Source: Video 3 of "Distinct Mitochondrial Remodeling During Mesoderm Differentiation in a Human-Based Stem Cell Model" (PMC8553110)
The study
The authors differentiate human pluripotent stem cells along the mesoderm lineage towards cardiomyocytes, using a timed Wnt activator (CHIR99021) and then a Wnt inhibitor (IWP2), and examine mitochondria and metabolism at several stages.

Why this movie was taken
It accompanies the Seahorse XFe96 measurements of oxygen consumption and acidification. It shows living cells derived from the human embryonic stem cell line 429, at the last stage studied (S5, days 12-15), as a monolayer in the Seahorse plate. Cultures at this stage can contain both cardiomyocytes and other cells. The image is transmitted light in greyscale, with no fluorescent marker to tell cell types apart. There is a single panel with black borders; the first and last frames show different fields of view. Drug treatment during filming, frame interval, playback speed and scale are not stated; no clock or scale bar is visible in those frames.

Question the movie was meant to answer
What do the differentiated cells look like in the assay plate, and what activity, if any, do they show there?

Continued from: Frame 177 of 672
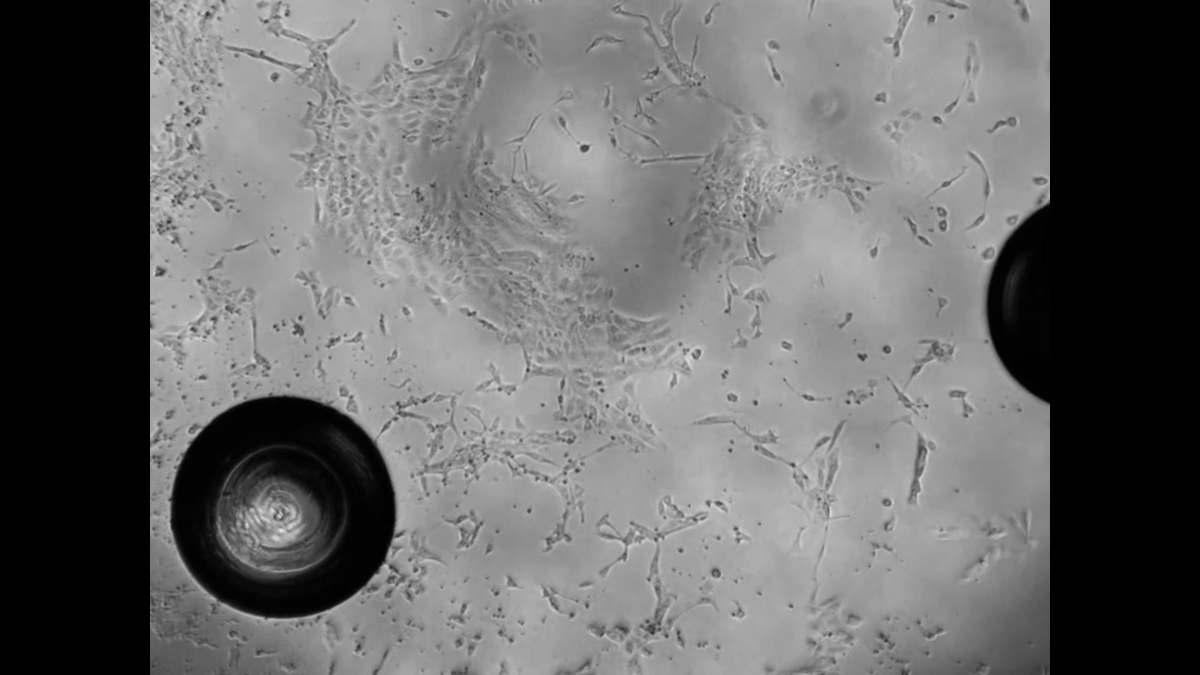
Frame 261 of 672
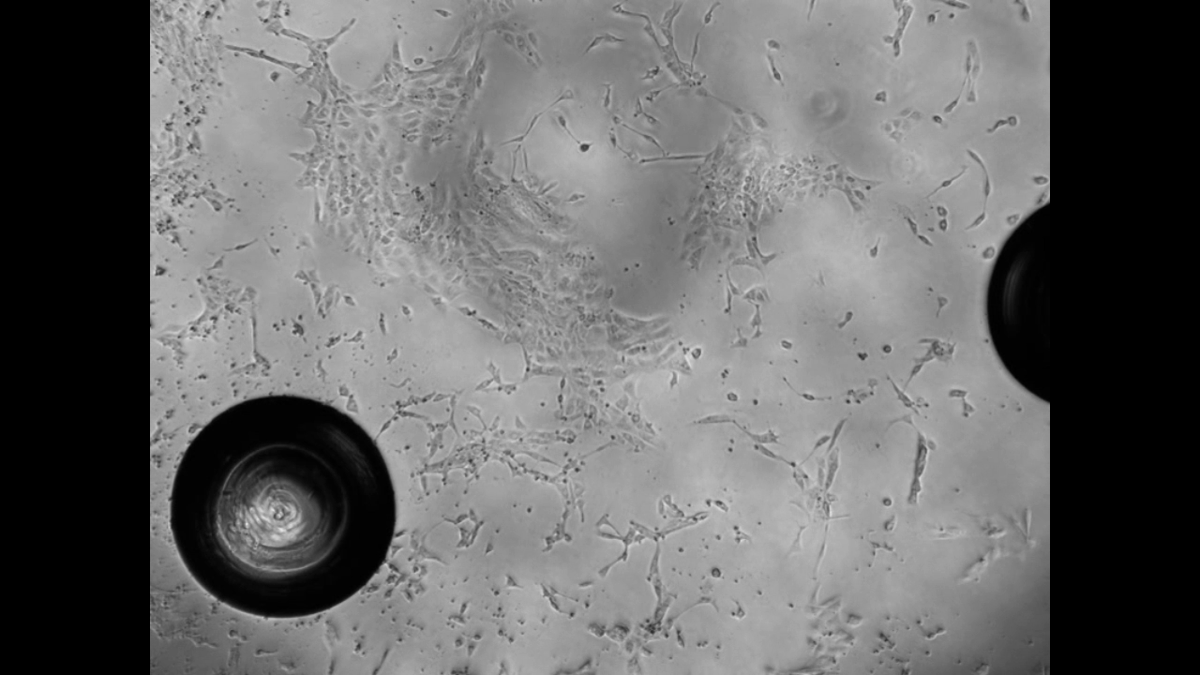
The sheet and the compact patch both beat while the plate is at rest, so rhythmic contraction is now visible without plate movement. The arc-shaped sheet contracts soon after the interval begins and again near its end. Each time, displacement rises within a few frames across most of the arc and then reverses. The compact patch contracts a few frames before the sheet near the end, and it contracts once more as the interval closes. The local directions differ and the bare substrate stays still, which fits cells shortening against anchored neighbours and not a moving plate.

The shortening is only a few per cent of a cell's length, so it is easily mistaken for flicker at this magnification. Cells on rigid plastic would be expected to develop force while shortening little. Spontaneous, fast, reversible contraction in these islands is strong functional evidence that they contain cardiomyocytes, although it does not say what fraction of the cells they are.

The sheet appears still for a long stretch between its two beats. The last relaxation is abrupt, as if images were dropped, so I would not call this pause an arrhythmia. The free edge around the bare centre neither advances nor retreats.

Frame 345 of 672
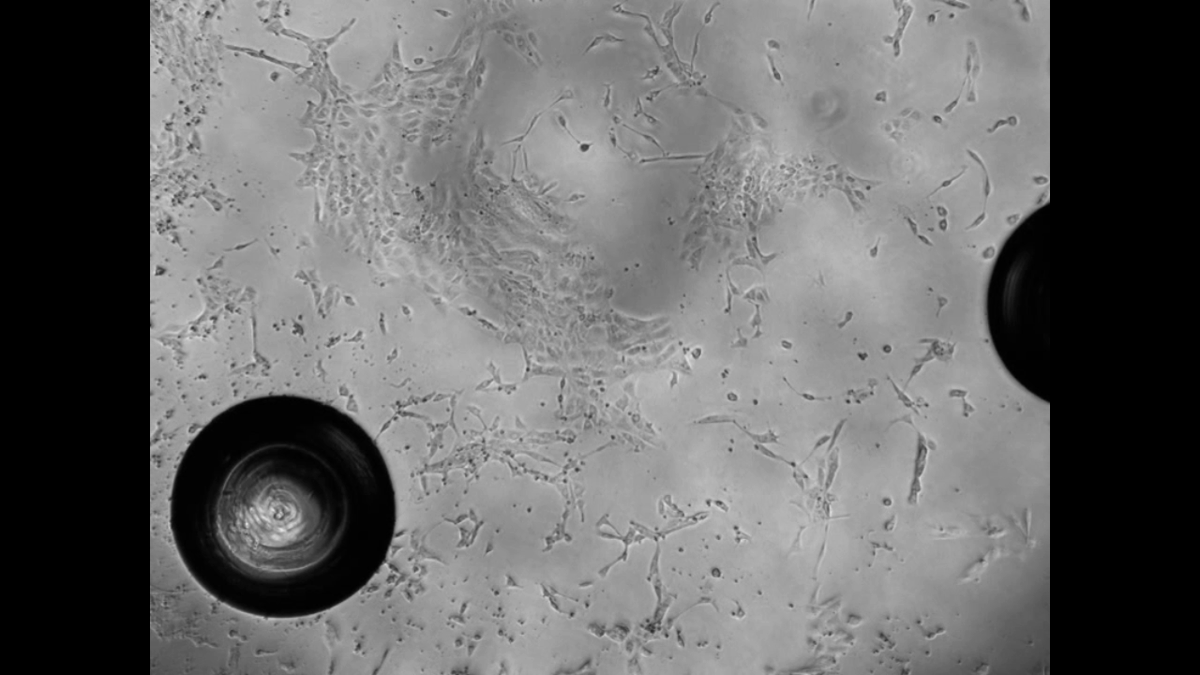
The arc-shaped sheet beats twice more with the plate at rest, once at the start of this interval and again about 40 frames later. Displacement spreads over most of the arc, rises within a few frames and fades over roughly ten to twenty, so shortening is faster than relaxation. That asymmetry is usual for cardiomyocytes, where calcium release is rapid and its removal by the sarcoplasmic reticulum pump and sodium-calcium exchanger takes longer.

The compact patch keeps its lead. It begins to contract a few frames before the sheet's second beat, and is contracting again as the interval ends while the sheet is still relaxed. Cells near the wall, on the far side of the sheet, shift a few frames after it. An order of patch, sheet and wall could be an impulse or a pull passing across connected cells, but with no visible bridge from patch to sheet it could also be two pacemakers running at nearly the same rate.

The bare substrate and the thin cells in the centre show little of this motion. No spread cell visibly rounds up, blebs or detaches, so there is no sign of acute injury over this stretch, though morphology cannot confirm viability.

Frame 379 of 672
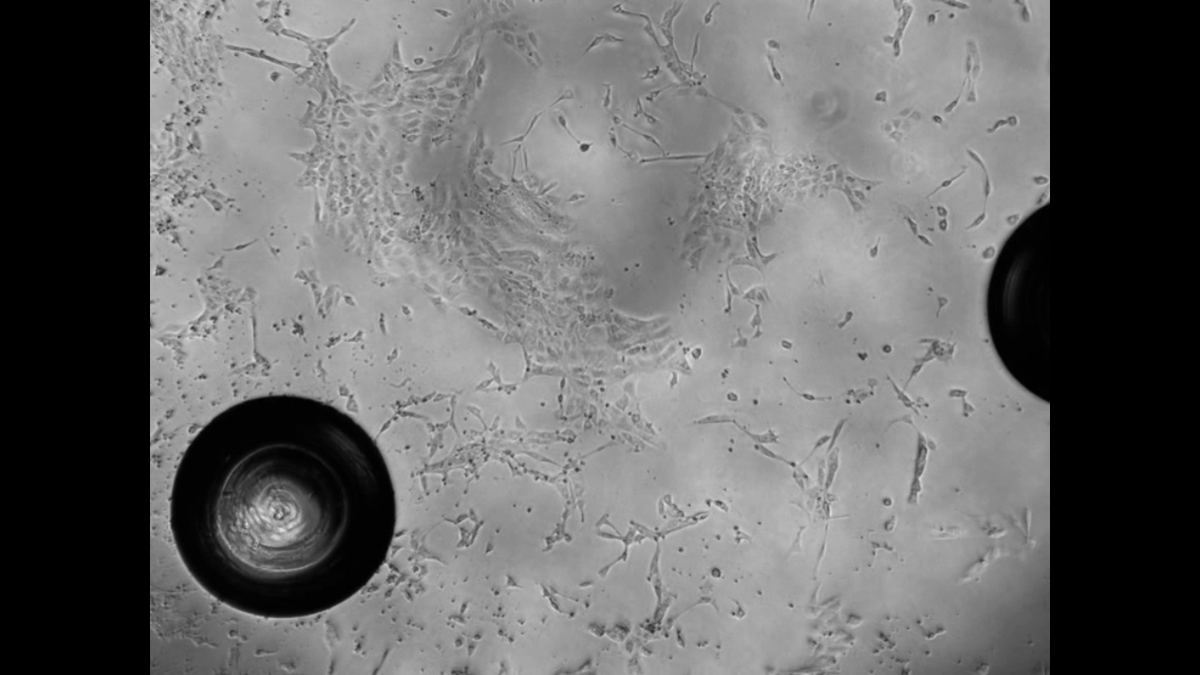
The sheet beats again early in this interval and then rests, keeping a spacing of about 40 to 50 frames from the beat before. The compact patch is already contracted at the start, and the sheet follows within a few frames. Both have relaxed about halfway through, and neither moves for the remainder.

The motion is strongest inside the packed sheet. A confluent layer can twitch internally while well-anchored margins barely move, because each shortening cell is held by neighbours and by its grip on the plastic. The sheet's free edge and the isolated spindle cells are therefore poor places to look for these beats.

The sheet has now contracted several times in the same cells with nearly the same pattern of displacement. This is what a gap-junction-coupled group of cardiomyocytes would do if one site repeatedly fired first. The movie does not show the impulse itself, so calcium- or voltage-driven spread remains an inference, and some of the moving cells may be passive neighbours pulled along.

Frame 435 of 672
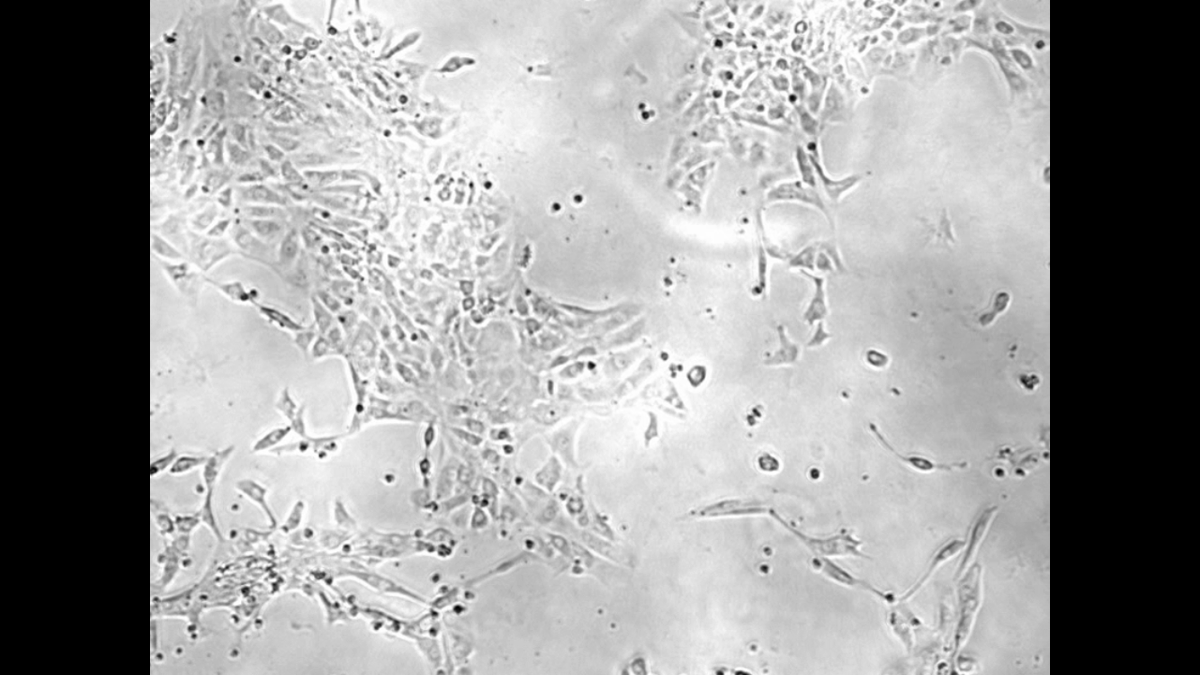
The cells are now seen at twice the magnification, which explains their apparent enlargement. The sheet's tip, the compact patch and the bent chain keep their arrangement across the switch, so nothing has grown or migrated. With the view lost and then changed, this interval is no test of beating.

The sheet resolves into broad, flat, closely apposed cells, some polygonal and others elongated side by side. Contacts like these could carry the gap-junction current that its coordinated beats imply, but no striations are resolved, so which of these cells are cardiomyocytes stays open. Below the sheet, thin cells frame a gap with a smooth, inward-curving edge, which supports tonic actomyosin tension here, away from the wall.

Many of the small dark bodies are much smaller than the spread cells and lie over them as well as on bare substrate. My earlier suggestion that these were rounded cells therefore weakens in favour of debris or apoptotic fragments. A few larger, bright-rimmed bodies in the gaps could still be whole rounded cells, but viability is unknown.

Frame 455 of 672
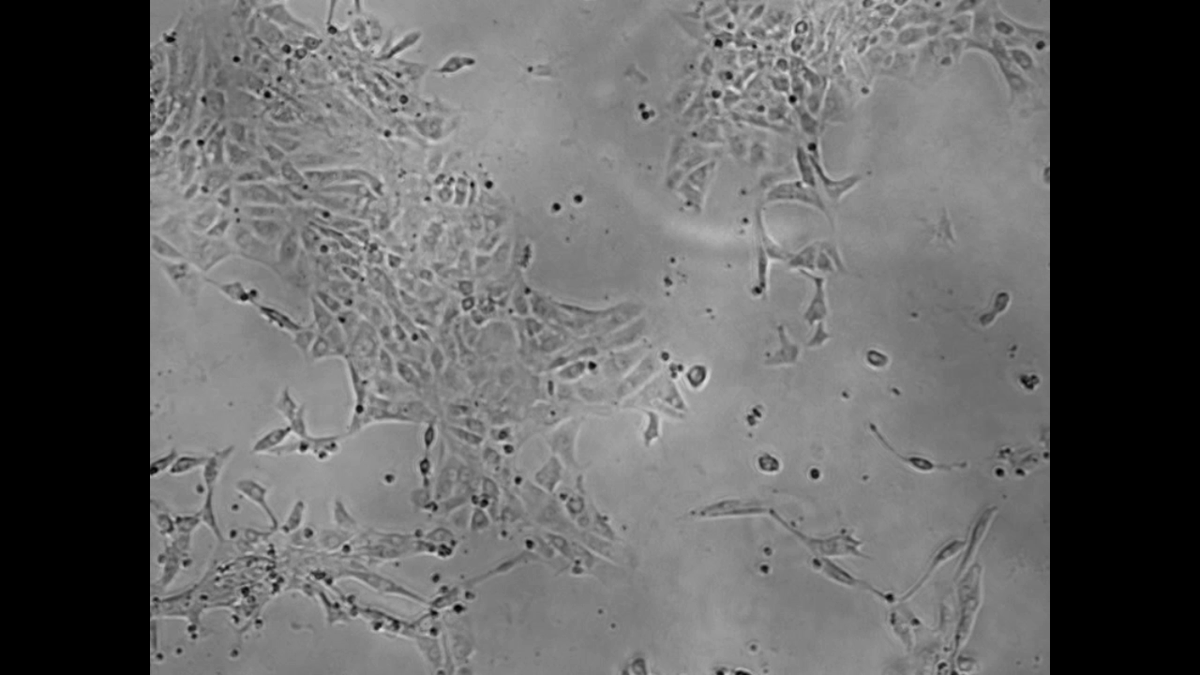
The sheet relaxes from a contraction at the start of this interval, and higher magnification makes the recoil easier to follow. Within the first several frames, its packed interior, its tip, the network below it and the compact patch return together towards longer, looser positions, then hold still. The patch now relaxes in step with the sheet instead of ahead of it.

A separate strand of thin spindle cells, lying apart on the bare substrate, does something different: it contracts just as the sheet is relaxing, then relaxes in turn. This strand looks sparse and fibroblast-like, so shape was a poor guide, because it too probably contains cardiomyocytes. Its different timing suggests a pacemaker of its own, which would be expected if no gap junctions connect it to the sheet.

The dimmer light at the end reveals flat cells and their borders in parts of the sheet that were washed out, so the layer is more continuous than it looked; the cells have not spread to fill it. That continuity gives cardiomyocytes ample neighbours for coupling and fits the sheet moving as one.

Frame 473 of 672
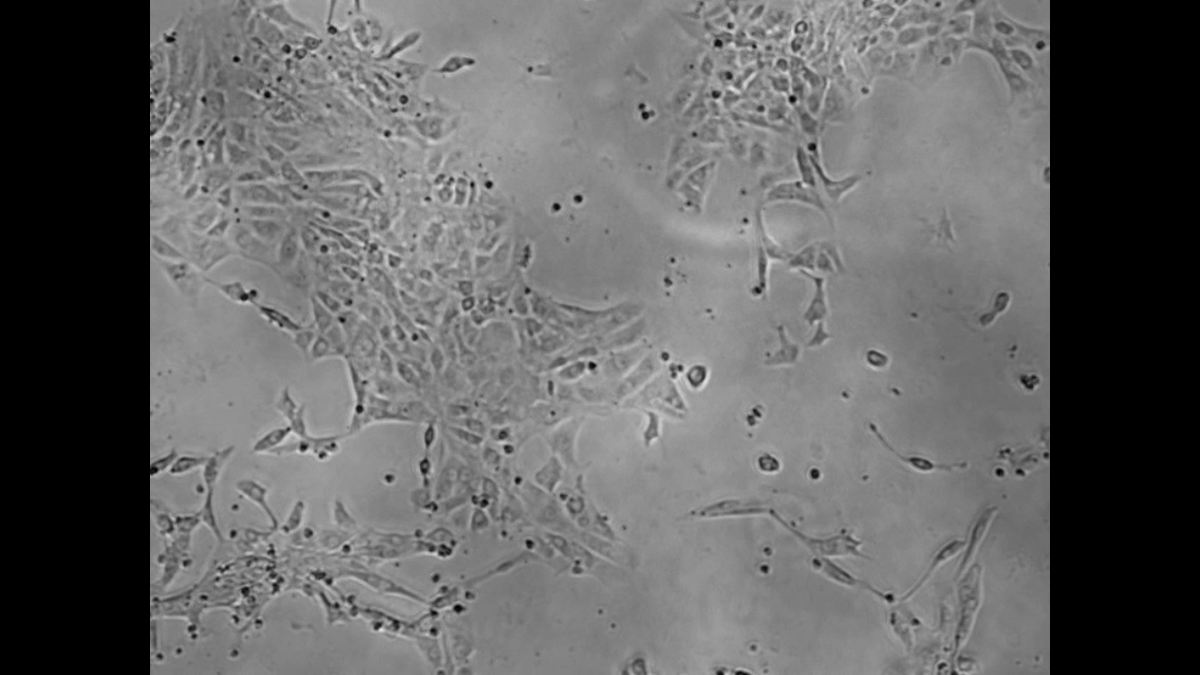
The cells rest between beats here. The light is steady, the plate is almost still, and the sheet's packed interior, its tip, the compact patch and the detached spindle strand all hold their positions. This stillness lasts only about 18 frames, well short of the sheet's usual 40 or so between beats, so it is a diastolic pause and not evidence of quiescence. In cardiomyocytes generally, this pause is when calcium stays low and pacemaker currents slowly depolarise the membrane towards the next firing.

The thin cells hanging from the compact patch curve around an oval bare gap and continue into a short chain. Their arched inner edge keeps its shape while the patch is relaxed, which fits steady actomyosin tension balanced by adhesion to the plastic, although tension itself is not measured here. The ion pumps, biosynthesis and proton leak of these resting cells would keep consuming ATP and oxygen between contractions.

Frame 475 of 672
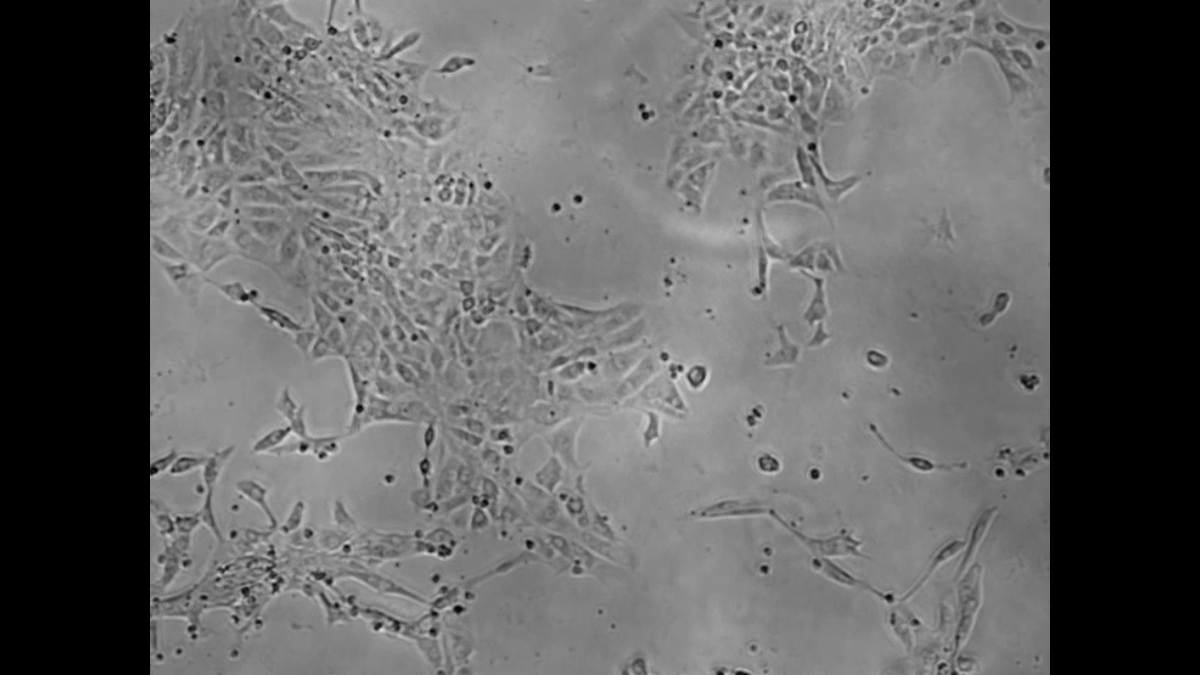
The sheet contracts abruptly here. Within two frames, with the plate at rest, its narrow packed cells, the tissue around them and the tip are all displaced, converging in some places and stretching in others. The oblique band looks compacted because it is one of the strongest sites, but it is not the only one: the branched network below and the compact patch across the gap contract at nearly the same moment. The strands along the concave margin are tugged slightly. Debris and isolated cells on the bare substrate stay put, so this is neither plate movement nor a refresh of the image.

This is what a cardiomyocyte beat looks like: a calcium rise lets myosin pull on actin, and each cell's shortening is largely absorbed by its neighbours and by its grip on the plastic. Even the strongest displacement is only a few per cent of a cell's length. The broad, nearly simultaneous onset suits an impulse spreading through gap junctions, although some of the cells that move may be passive ones pulled along.

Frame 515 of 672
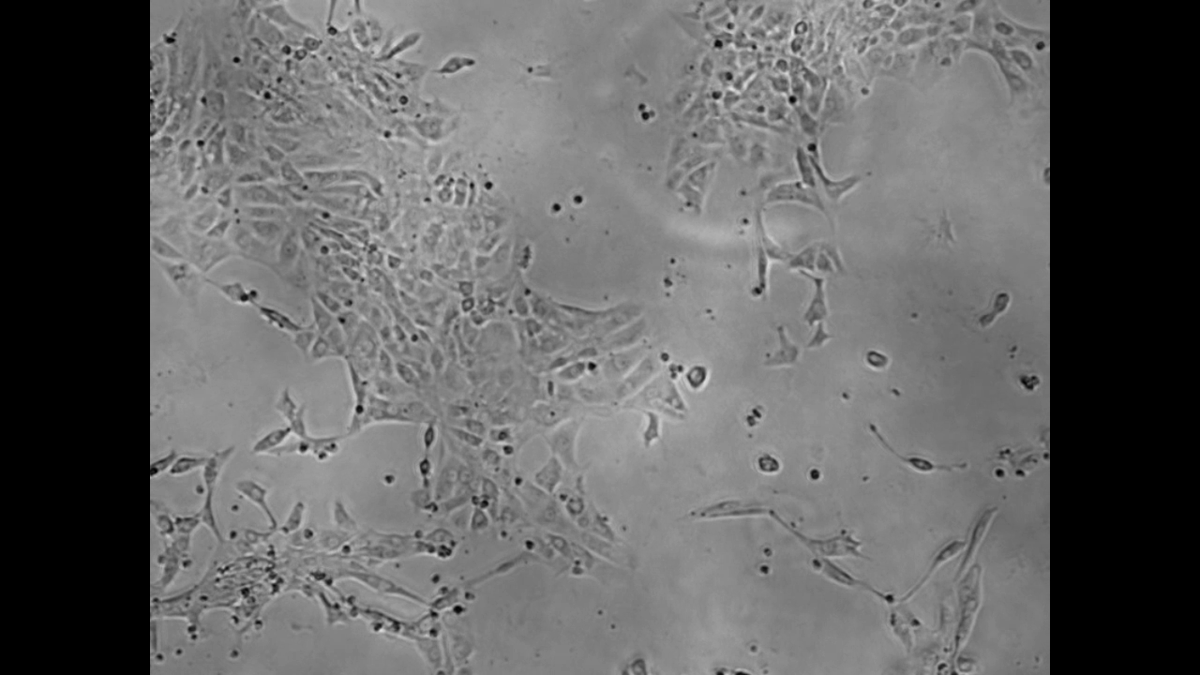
The sheet relaxes and then begins its next beat within this interval. Its narrow cells draw out again over the first dozen frames, together with the rest of the sheet, the network below and the compact patch. They then stay still for about 20 frames. Near the end the lower network shortens first, and the sheet and patch start to follow in the last frames. The early start in the network could mean that the impulse enters the sheet from that side.

The detached spindle strand contracts on its own during the sheet's pause and is already relaxing when the sheet starts again. Its independence also shows that these local motions are not whole-image changes. In cultures of dispersed human embryonic stem cell cardiomyocytes, isolated cells beat at widely differing intervals (PMC8178324), so an unconnected strand would not be expected to keep the sheet's time.

In cardiomyocytes generally, relaxation follows when calcium is pumped back into the sarcoplasmic reticulum or out of the cell, letting cross-bridges detach while stretched neighbours and elastic proteins restore length. Both the myosin cycle and the pumping consume ATP, so this activity adds to the well's respiration.

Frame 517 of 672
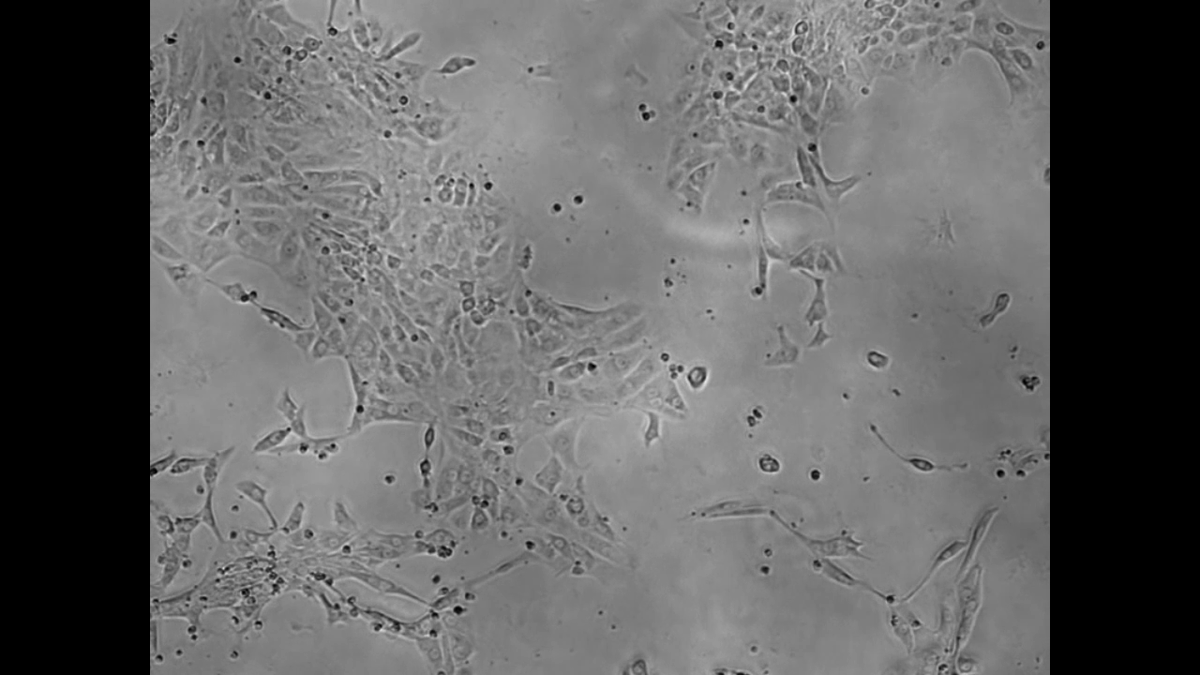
The sheet completes its second beat in this close view. In two frames the contraction that had just begun grows to its full size across the packed interior, the tip and the compact patch. The oblique band compacts much as before, and the same cells move in broadly the same directions. This comes about 42 frames after the previous peak, so the sheet is firing repeatedly and not twitching once. Each calcium rise would re-engage myosin before neighbours and elastic proteins restore length.

The network below started slightly earlier and is already near its peak, consistent with the impulse reaching the sheet's interior after it. The compact patch contracts in the same frames as the sheet. With no visible bridge across the bare gap, that could be unseen coupling or two pacemakers briefly in step.

The detached spindle strand finishes relaxing as the sheet contracts. Opposite motion in two places at the same instant rules out a focus change or image refresh as the explanation for both.

